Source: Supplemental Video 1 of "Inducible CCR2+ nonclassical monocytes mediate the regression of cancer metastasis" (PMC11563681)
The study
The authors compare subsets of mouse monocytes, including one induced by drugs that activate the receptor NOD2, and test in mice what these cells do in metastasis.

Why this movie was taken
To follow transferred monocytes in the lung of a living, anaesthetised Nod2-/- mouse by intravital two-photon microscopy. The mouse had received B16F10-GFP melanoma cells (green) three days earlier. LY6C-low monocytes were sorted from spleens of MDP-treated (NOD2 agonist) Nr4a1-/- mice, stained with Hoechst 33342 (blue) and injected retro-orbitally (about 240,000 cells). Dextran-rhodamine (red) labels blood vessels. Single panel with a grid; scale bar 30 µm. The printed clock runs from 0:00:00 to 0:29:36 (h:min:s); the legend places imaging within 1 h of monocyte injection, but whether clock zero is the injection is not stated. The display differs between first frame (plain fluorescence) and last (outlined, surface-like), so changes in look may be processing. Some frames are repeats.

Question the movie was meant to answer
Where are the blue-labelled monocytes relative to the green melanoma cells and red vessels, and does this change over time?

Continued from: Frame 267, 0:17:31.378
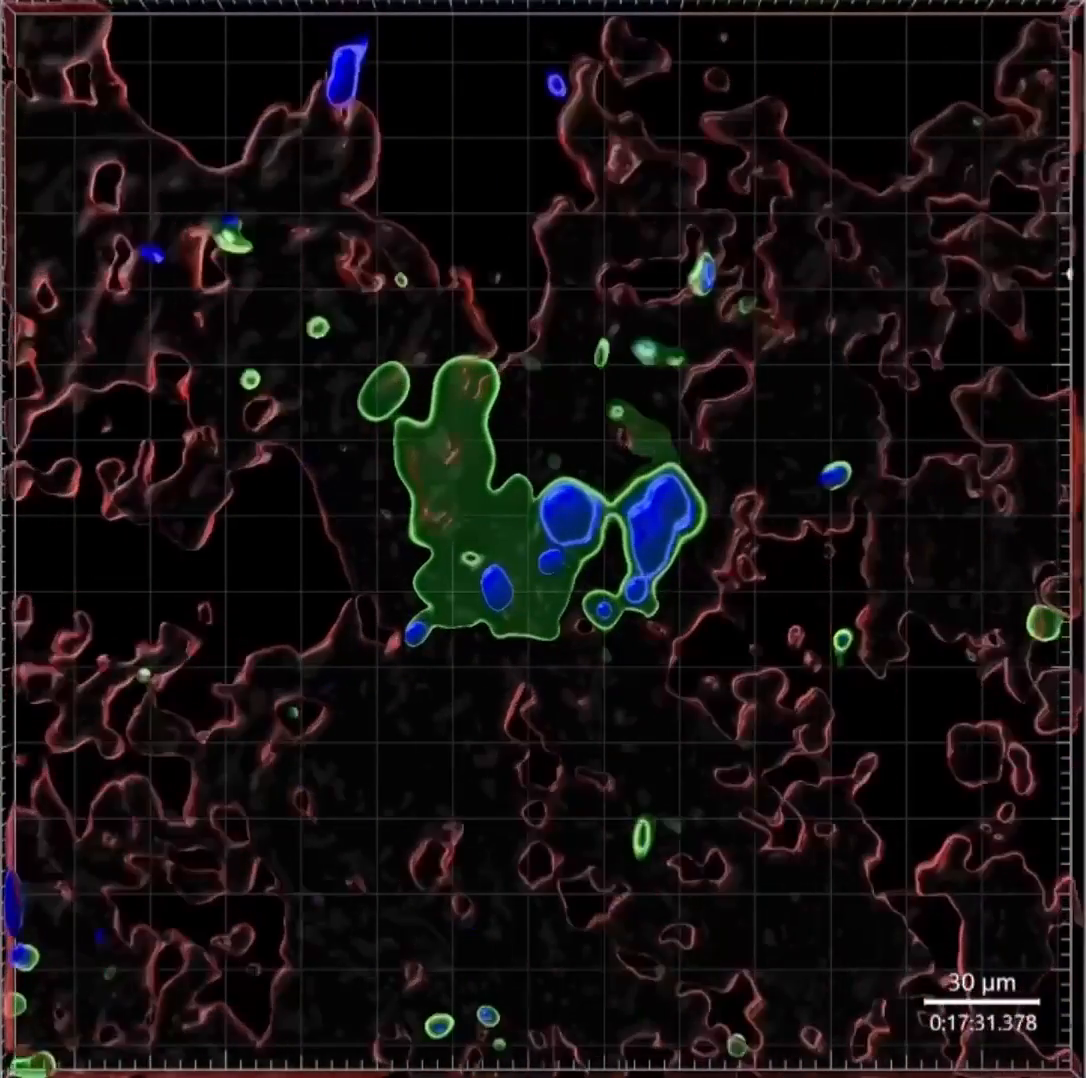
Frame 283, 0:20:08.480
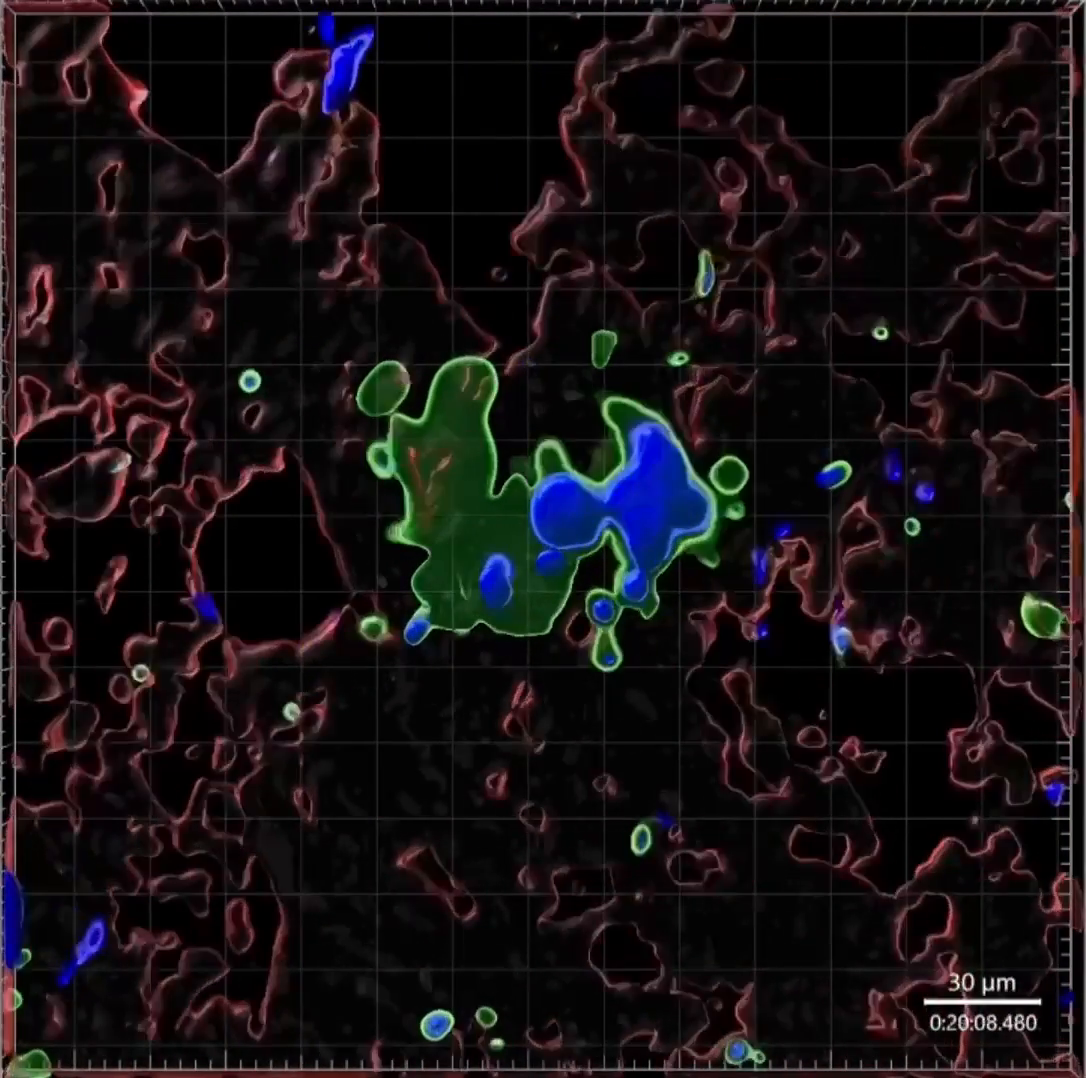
The melanoma and the cells beside it keep their arrangement until at least 19:32, with the thin GFP bridge persisting for two minutes. By 20:08 the Hoechst surfaces of the large body and flank body merge into a mass about 48 µm across, while GFP expands around both. This is the clock time at which the raw view changed within 12 seconds. No incoming cell is tracked, so a depth shift that pushes diffuse signal over the threshold is likelier than monocytes clustering.

Hoechst specks appear together beyond the flank, some beside dextran, and others arise far from the tumour. Such widespread appearance argues against recruitment to the melanoma; some specks lie where septal fibres came into view, so they may be matrix.

The small GFP body beyond the flank returns, now about 9 µm wide, so rendering may enlarge my earlier 5 µm estimate. Two other small bodies lose and regain Hoechst surfaces in place, which supports fluctuating mixed signal. The tumour still shows no GFP loss suggesting killing.

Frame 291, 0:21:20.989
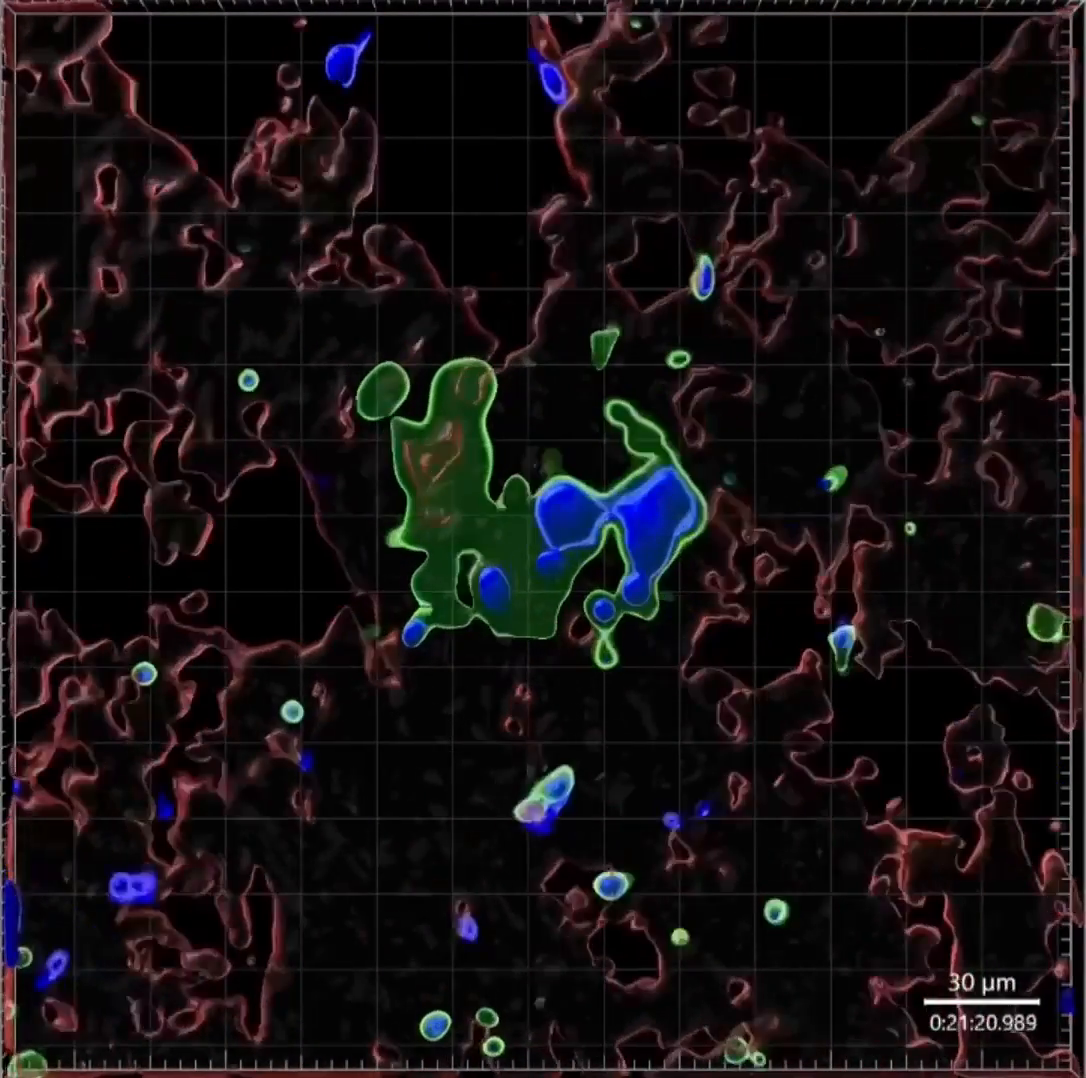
The melanoma and its companion cells stay put until 21:08, then the imaged depth probably shifts. In the next 12 seconds the flank Hoechst surface loses its upper lobe, the GFP around it shrinks to a thin hook, the small GFP body beyond it disappears and dextran outlines change across the lung. Cells retracting would not alter the whole field at once. The large and flank bodies still touch through a narrow Hoechst neck, so rendering does not separate them.

A double-labelled surface about 20 µm long appears roughly 35 µm below the tumour edge, with other double-labelled bodies farther away. None has a track. At this clock time the plain view showed two elongated bodies side by side there, so the surface probably joins two neighbours. They could be monocytes lodged at a septal junction, but shared GFP-channel signal leaves autofluorescent cells equally possible.

The slit in the tumour's GFP beside its elongated Hoechst body, already reopening before 21:08, widens into a gap about 14 µm long. Its timing favours signal loss with depth over killing.

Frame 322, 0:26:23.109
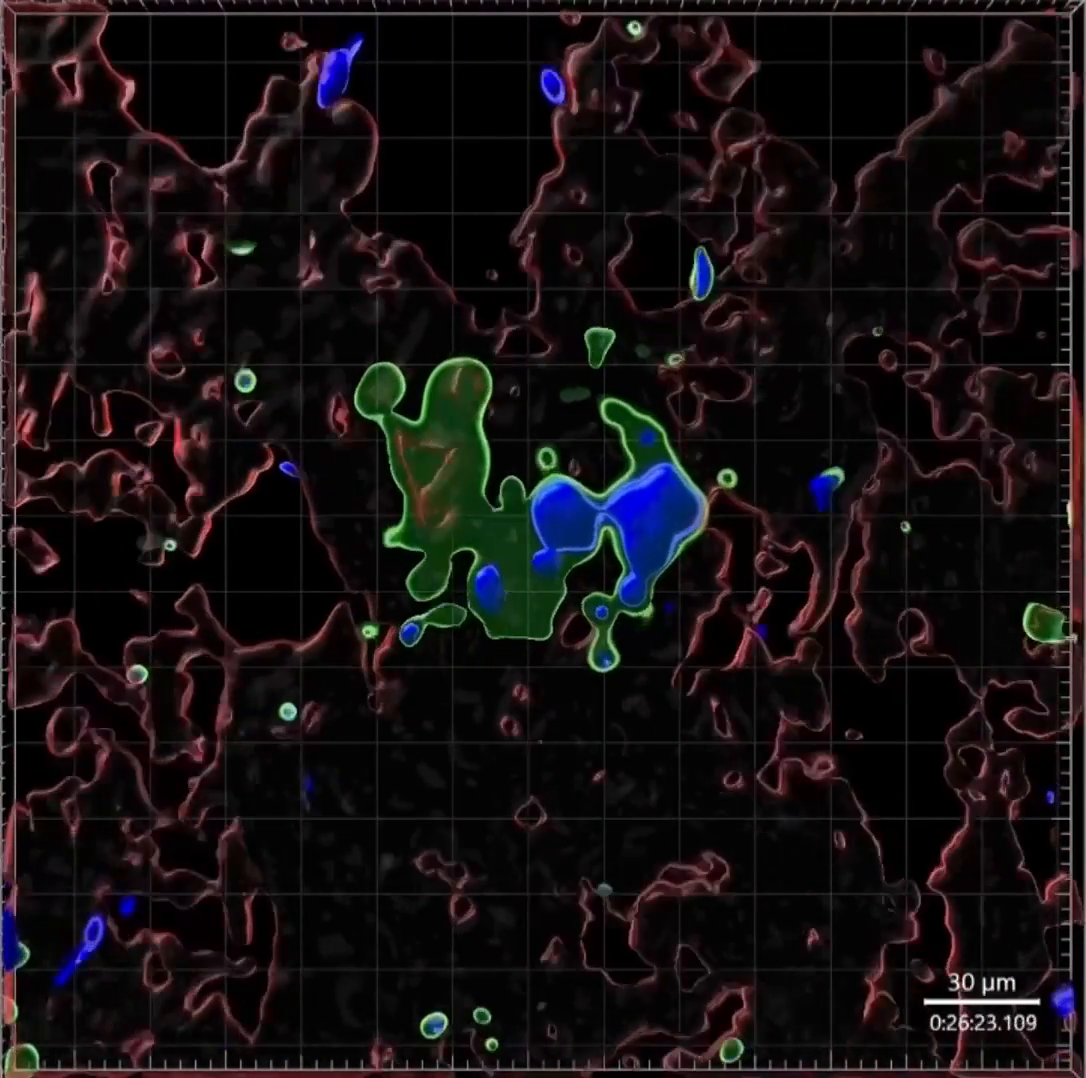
The melanoma and its closest companion cells stay together for these five minutes, and no labelled cell is seen travelling to join them. The double-labelled bodies below the tumour are gone by 22:09, as are several others that appeared with them. Losing them together, without tracks, again fits a passing depth shift better than monocytes detaching one by one.

The large and flank bodies' Hoechst surfaces stay joined throughout, but the neck between them fluctuates: about 4 µm at first, 9 µm at 23:21, under 3 µm by 23:46, then 5–7 µm. The 23:21 widening matches pinpoints that flared between the bodies in the plain view, where the bodies themselves remained separate. The join therefore reflects dim or brief signal between neighbours more than lasting fusion.

A double-labelled body about 14 µm long appears in the space above the large body at 25:10, lies about 9 µm nearer the flank and smaller at 25:34, and leaves only a GFP trace by 25:58. A passing cell or fragment would fit, but two sightings make no track.

The tumour's lower gap opens outward by 26:23, separating a thin GFP strip beside a small Hoechst body. A change across so narrow a bridge looks more like signal crossing threshold than killing, though slight cell-shape changes are possible.

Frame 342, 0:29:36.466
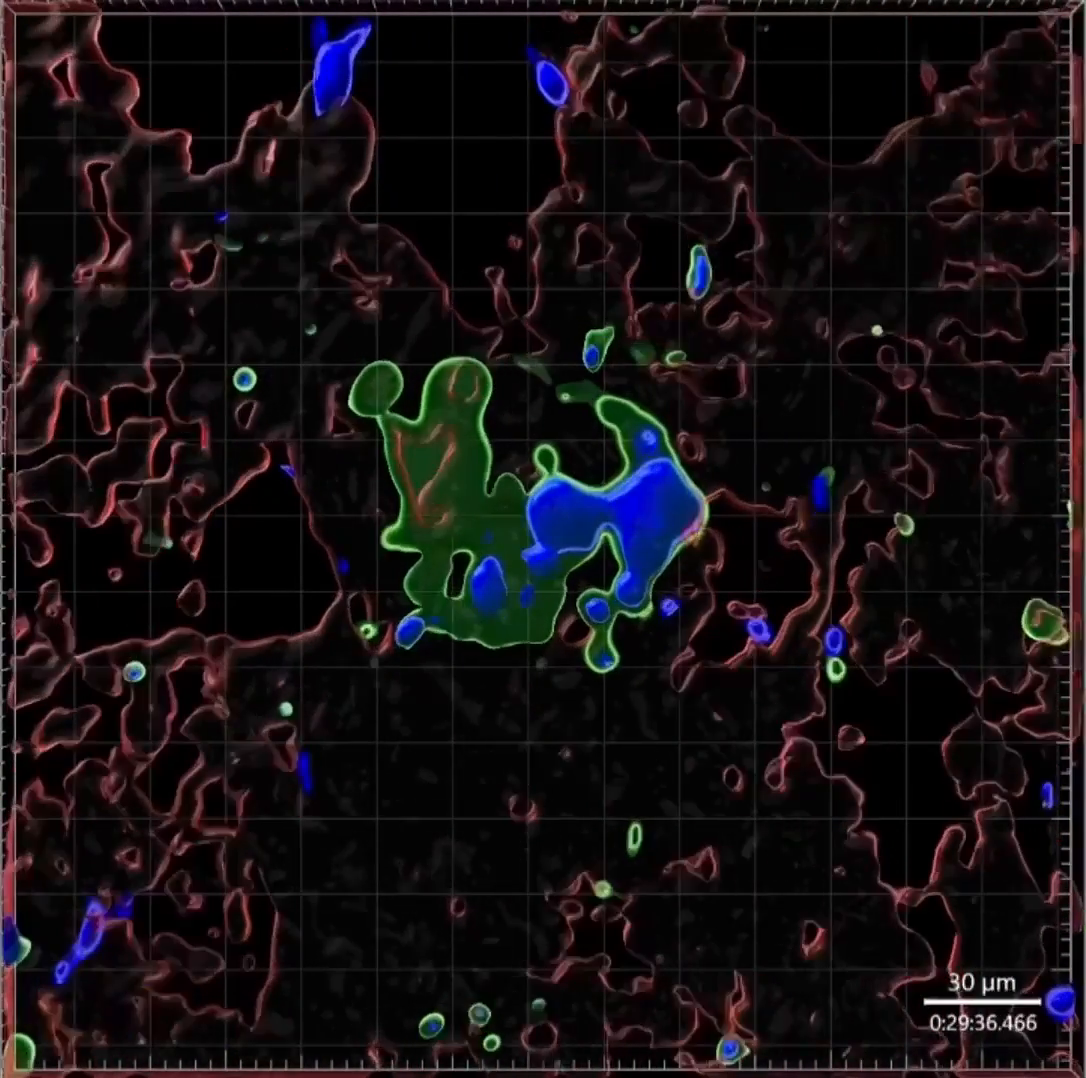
The melanoma and its companion cells finish the movie as the same settled group, with no labelled cell seen travelling in to join it. The tumour's lower GFP strip rejoins the main mass by 28:24 and encloses a gap about 12 µm long that lasts to the end. Having GFP return there weakens a killing reading further, although signal crossing the threshold remains likelier than regrowth.

The Hoechst neck between the large and flank bodies widens to about 9 µm again, as it had briefly at 23:21, without either body moving. The mass, about 46 µm long, is best read as several neighbouring bodies joined by dimmer signal: at 25:10 the plain view still showed them apart, each about 9–14 µm across. They could be packed monocytes or other double-signal cells.

A small GFP body just above the flank gains Hoechst signal in place. Other Hoechst surfaces, 25–35 µm beyond the flank near dextran, enlarge or reappear without tracks. One lies where a GFP-poor septal strand had been seen, so it may be matrix; others mark places where double-signal bodies already lay.

Overall, the movie supports lasting proximity between Hoechst signal and melanoma and brightening there; it does not show recruitment, engulfment or killing.

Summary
In the lung, circulating monocytes can crawl along or arrest in capillaries near lodged tumour cells. Here, an established B16F10-GFP colony about 70 µm long and its Hoechst-positive neighbours behave as a settled group that brightens in place. At 0:00, candidate monocytes already lie along one flank and overlap the tumour. Through the raw view (to about 25:46), Hoechst-channel signal rises about fourfold in the large body and sixfold in the flank, while the elongated body among the tumour cells stays level, so display gain alone cannot explain it. The surrounding lung also brightens about threefold and septal fibres appear, so a depth shift may contribute. Abrupt changes near 20:08, largely reversed by 21:20, alter tumour, neighbours and fibres together.

The rendered view replays from about 3:00 and adds dextran-labelled vessels. The flank and tumour outlines join and separate between 13:53 and 17:31, and the large and flank Hoechst surfaces merge by 20:08 into a mass about 46 µm long at 29:36. The raw view shows separate bodies of about 9–14 µm there at 25:10, so the merging is largely brightening signal crossing a threshold. The tumour persists, without convincing killing.

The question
The movie answers this partly. Hoechst-positive bodies lie beside or overlapping the melanoma from the first frame, this proximity lasts, and their signal increases in place, which could reflect accumulating label or a changing depth. No cell is tracked joining them, so the movie does not establish recruitment or engulfment. Dextran surfaces surround the colony and approach some Hoechst bodies, but overlap in depth prevents assigning cells as inside or outside vessels. Several distant Hoechst surfaces match GFP-poor septal strands and are probably matrix. Without unlabelled or tumour-free controls, the remaining bodies cannot all be called transferred monocytes.

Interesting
1. The flank bodies carry both Hoechst-channel and GFP-channel signal, with changing pinpoints. They could be phagocytes holding tumour material, but a very bright body about 140 µm from the tumour carries similar double signal, so Hoechst spillover or autofluorescence is at least as plausible. Confidence in engulfment is low. Spectral imaging, transfer of reporter monocytes and tumour-free controls would separate these, followed by confocal stacks for internal GFP.

2. Dextran is sparse across the tumour and its flank. The colony may have displaced or compressed capillaries, or grown outside them; poor dextran detection could look the same. The sparse signal is clear, its cause uncertain. Endothelial staining with perfused lectin in full-depth stacks would test perfusion and tumour location.

3. Small round GFP-bright bodies, about 5 µm across in the raw view, appear beyond the flank. One lies in the dark airspace at 15:54, one like it is against the septal wall about 11 µm away from 16:43 to 17:07, and a brighter one marks nearly the same wall from 20:08 until 21:20. Other work shows arrested tumour cells shedding fragments that lung myeloid cells take up, so these could be fragments, perhaps one loose in the airspace, but cell tips or separate particles at different depths remain possible. Confidence is low. A membrane-plus-nuclear tumour reporter would distinguish fragments from cells.

